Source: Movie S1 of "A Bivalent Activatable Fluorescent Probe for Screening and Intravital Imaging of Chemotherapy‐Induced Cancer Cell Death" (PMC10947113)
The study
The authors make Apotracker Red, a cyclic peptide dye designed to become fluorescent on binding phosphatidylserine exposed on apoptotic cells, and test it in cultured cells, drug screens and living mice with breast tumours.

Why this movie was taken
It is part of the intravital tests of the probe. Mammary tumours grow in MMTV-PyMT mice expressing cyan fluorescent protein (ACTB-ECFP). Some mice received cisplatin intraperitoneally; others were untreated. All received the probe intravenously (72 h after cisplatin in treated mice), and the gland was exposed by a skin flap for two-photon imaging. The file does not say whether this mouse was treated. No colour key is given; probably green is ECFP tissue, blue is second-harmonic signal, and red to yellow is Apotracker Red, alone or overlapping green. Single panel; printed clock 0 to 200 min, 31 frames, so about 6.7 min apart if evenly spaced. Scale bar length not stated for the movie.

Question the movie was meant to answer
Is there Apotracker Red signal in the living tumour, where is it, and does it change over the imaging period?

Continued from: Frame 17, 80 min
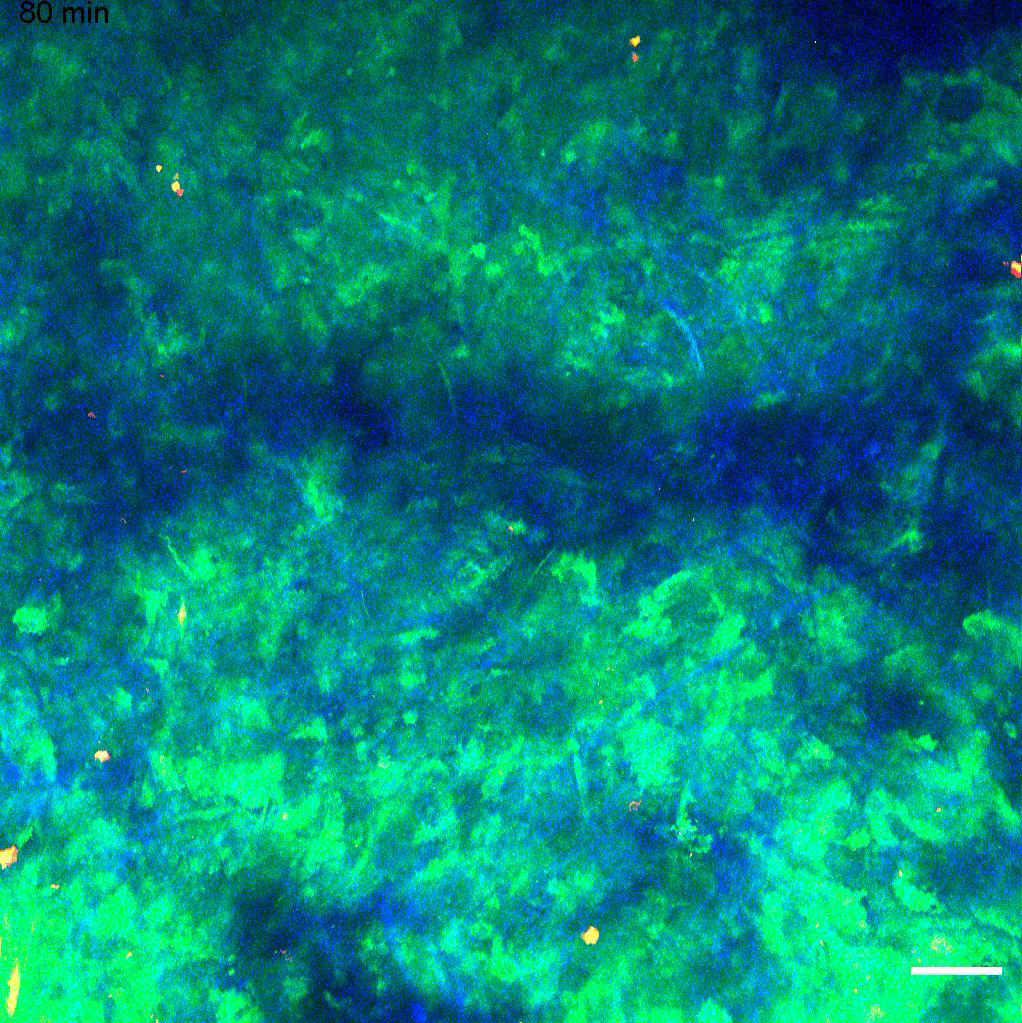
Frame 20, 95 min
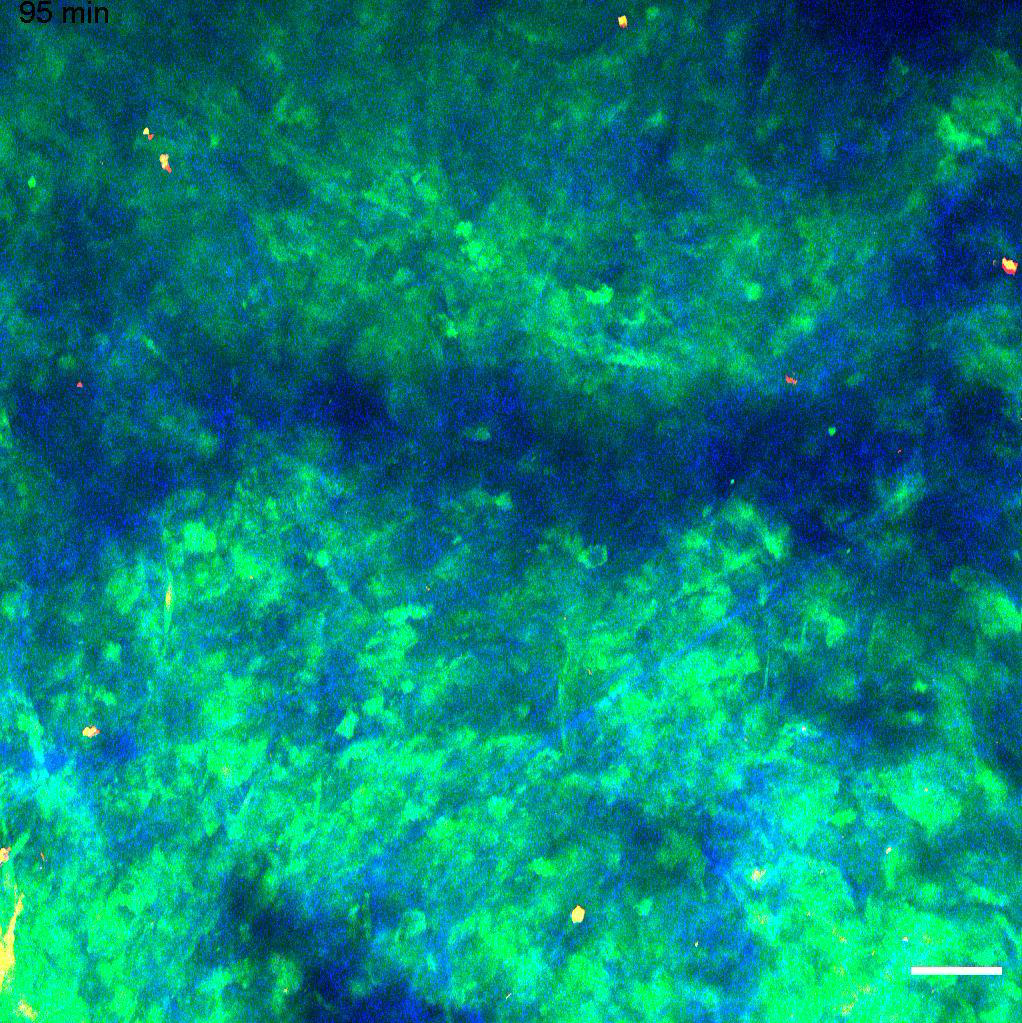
The tumour keeps creeping sideways over these 15 min, and most of its dead-cell material survives another change of depth. Both upper probe-positive bodies, the two lower lumpy ones and the spindle-shaped cell shift by similar amounts, while the lateral-margin bodies hardly move, again fitting a separate layer.

One upper body and its small separate piece seem to part from 85 to 95 min, but this does not show an apoptotic fragment drifting free. Since 15 min their spacing has shrunk and grown repeatedly along one image axis while staying nearly constant across it. Spacings between other bodies also vary on that axis, as expected if tissue moves while the scan is taken.

The largest probe-positive structure is now a streak near the lower margin, which roughly doubles in length, more than drift explains. Part of it lies close to where the earlier streaks should have moved, so refocusing on an elongated stromal or vessel-associated cell, or autofluorescence, is likelier than spreading death.

The ECFP-rich tissue beside collagen shows a rounded probe-positive focus at 85 min that fades at 90 and returns at 95, which points to depth change. The curved collagen strand and a ragged ECFP-positive cell vanish by 85 min, supporting refocusing. The small body at the gap's edge from 90 min sits where the stationary one lay before 80 min, so it is probably the same debris, not a new death.

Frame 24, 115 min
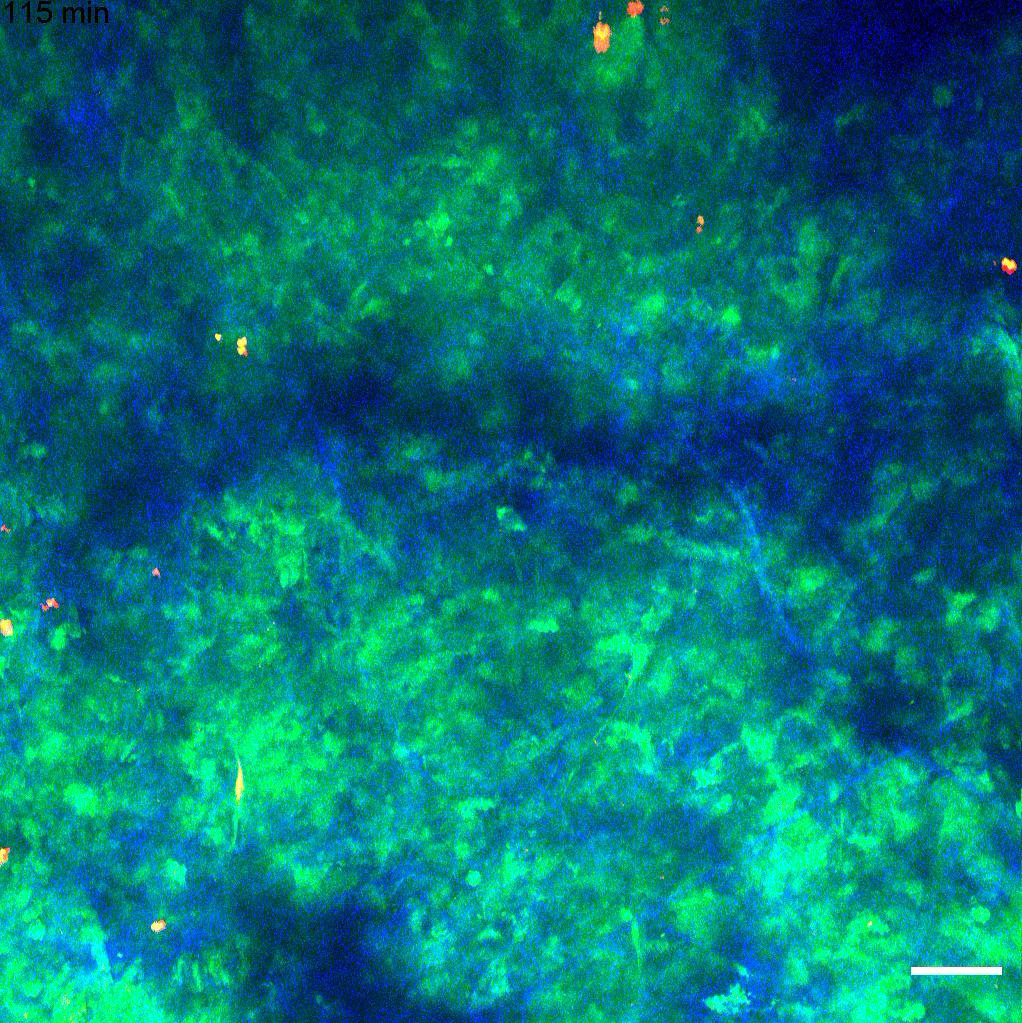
The tumour's established dead-cell material mostly endures: the tissue creeps little until 110 min, then slides abruptly as one mass by 115. The upper probe-positive bodies, a lower lumpy one and the spindle-shaped cell are displaced similarly, as expected for material lodged in tissue. Lateral-margin bodies and dark gaps hold their places, again supporting a separate, overlying layer.

The bodies at the upper edge match the cluster of 0-10 min in arrangement and in distance from the isolated body, so that cluster has probably returned to view after nearly two hours, not died anew. One left-edge body matches a small one at that edge from 55 to 75 min; others come from tissue not seen before. A lower body simply leaves view.

The spindle-shaped cell has kept its long processes and strong central probe signal for about 70 min. Apoptotic cells usually retract and fragment, so a living phagocyte or stromal cell holding debris, or autofluorescence, becomes likelier than active apoptosis. With the related probe Apo-15, lung macrophages seemed to gain fluorescence by taking up labelled cells [PMC7423924].

The upper body's small piece shows no steady drift. The curved collagen strand and ragged ECFP-positive cell of 80 min reappear at 105 min, while the small body at the gap's edge fades, so focus is moving back and forth. The lower streak shortens by 105 and partly regrows by 110.

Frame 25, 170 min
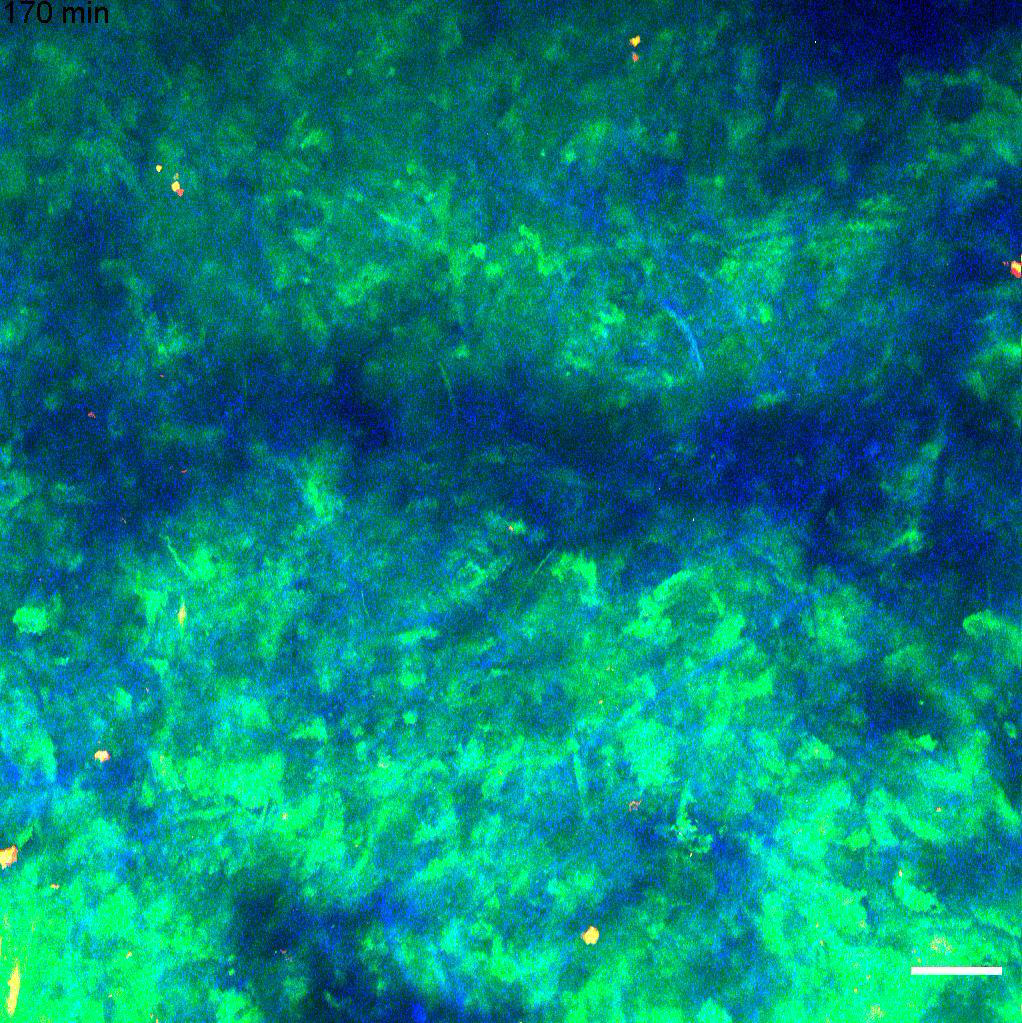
The tumour gives no new information here: the picture labelled 170 min is the 80 min picture again, identical in every cell, probe-positive body and collagen strand, and even in the random detector noise. Living tissue that slides and refocuses every few minutes cannot repeat that noise, so the same recording has been given two clock times. The apparent return of the tissue from its 115 min position is therefore not a movement that can be timed, and the survival of the upper bodies, lower body and spindle-shaped cell to 170 min is not shown.

The file also has no pictures between 115 and 170 min. It does not reveal whether this view truly belongs to 80 min, to 170 min or to neither, so deaths, engulfment, probe uptake and clearance over these 55 min all remain unknown. What stands is the biology already described for this view: sparse, focal Apotracker Red signal, most of it lodged in tissue, and a spindle-shaped ECFP-positive cell with a probe-positive centre.

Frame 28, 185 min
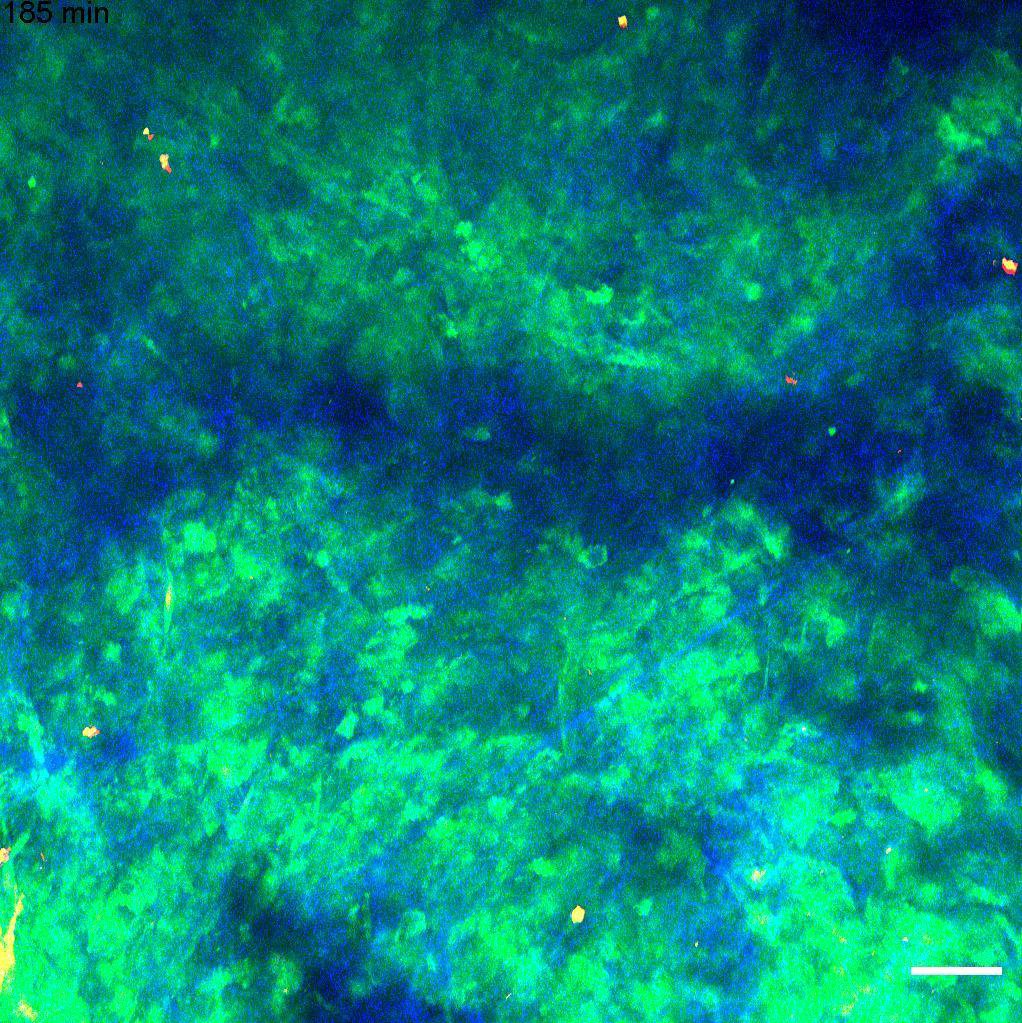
The tumour again shows nothing independent over this interval: the pictures labelled 175, 180 and 185 min are those of 85, 90 and 95 min, matching in every structure and in their noise. The creeping tissue, the streak lengthening near the lower margin, the changing distance between one upper body and its small piece, and the small body returning at the dark gap are the events already described at the earlier times. Their recurrence is not evidence that the tumour repeated them, nor that dead-cell material and the spindle-shaped cell's processes lasted to 185 min.

The repeat means that each of these changes has been observed once. A cell-death event seen twice in a tumour would hint at a recurring process; here it reflects only a duplicated recording, so the balance between new phosphatidylserine exposure, clearance and refocusing is unchanged.

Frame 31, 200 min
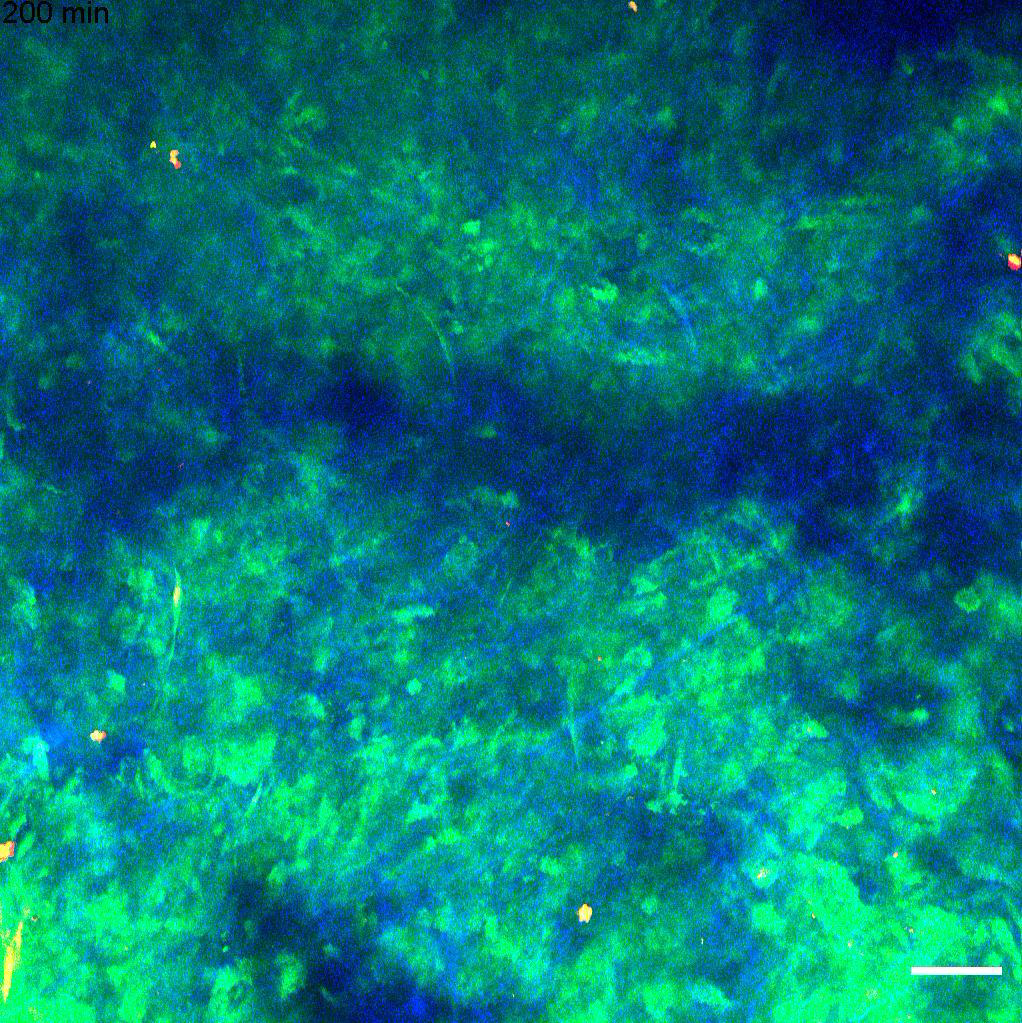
The tumour's state at 200 min is not established, because the last three pictures, labelled 190, 195 and 200 min, repeat those of 100, 105 and 110 min down to their noise. The fading of the small body at the gap's edge, the shortening of the lower streak, the shrinking and widening of the upper pair and the re-emerging curved strand are the refocusing episode already seen at the earlier times. They do not add a second case of fading, clearance or fragment movement.

Across the 24 distinct pictures, which cover at least part of the labelled period, Apotracker Red signal stays sparse and focal, with several bodies that remain recognisable as the tissue slides and no clear wave of death or engulfment. Slow clearance or stable debris could explain that persistence. Whether it extends from 115 to 200 min, and whether cisplatin contributed, remains unknown.

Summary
This mammary tumour, driven by the PyMT oncogene, combines ECFP-positive cells with collagen-rich stroma. Dying cells expose phosphatidylserine, which Apotracker Red should label and which normally invites phagocytes to engulf them. Probe signal is already present at 0 min as sparse, lumpy bodies, and it remains sparse in every distinct picture. Tissue sliding and refocusing dominate the visible change, especially at 10–35 min, 75–80 min and 110–115 min.

The pictures labelled 170–200 min are exact repeats of those labelled 80–110 min, including their noise, and there are none between 115 and 170 min. Only 24 of the 31 pictures are distinct. The file does not show which set of clock times is right, so times after 75 min are uncertain except, probably, the single 115 min picture. Several foci that vanish and return occupy nearly the same places in the tissue, so they are better explained by depth change than by new deaths.

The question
The movie answers this partly. Probe-channel signal is present in or on the tumour from the start. It lies in focal lumpy bodies, a spindle-shaped ECFP-positive cell, ECFP-rich patches and streaks near the lower margin. Signal that travels with tissue is probably inside it; three stationary bodies probably are not.

Change over time is less clear. Several bodies persist, and there is no convincing wave of death or clearance, but drift, focus changes and tissue motion during the scan hide individual onsets, losses and fragment movements. The last 30 labelled minutes add nothing independent. Phosphatidylserine specificity and a cisplatin effect cannot be judged without probe-free controls and the mouse's treatment.

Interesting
1. Dead-cell material may be long-lived. The original cluster and the isolated body can probably both be followed from 0 to 115 min, suggesting slow clearance or stable debris. I am fairly confident of persistence to the 115 min picture, but not of its cause. Image volumes with labelled macrophages, and compare normal clearance with blocked engulfment.

2. The spindle-shaped cell is visible at 5–10 min with little probe signal, is weakly and variably positive at 15–40 min, and is strongly positive from 45 min to the 115 min picture, keeping long processes. It could be a phagocyte or stromal cell acquiring debris; uptake of labelled cells by macrophages was inferred for the related probe Apo-15 [PMC7423924]. Living cells can also expose phosphatidylserine transiently through the calcium-activated scramblase TMEM16F [PMC12592367]. A different slice or autofluorescence remains possible, so confidence is low. Test with lineage reporters, lysosome labelling, emission spectra and probe-free mice.

3. Three probe-channel bodies that do not follow the tissue first appear at 35–45 min, together with a rise in background everywhere and bursts along scan lines. Debris reaching the exposed surface, coverslip or optical path is likelier than tumour-cell death. I am fairly confident of the separate layer, but unsure of its origin. Collect depth stacks, wash the surface, and compare with a less invasive imaging window.

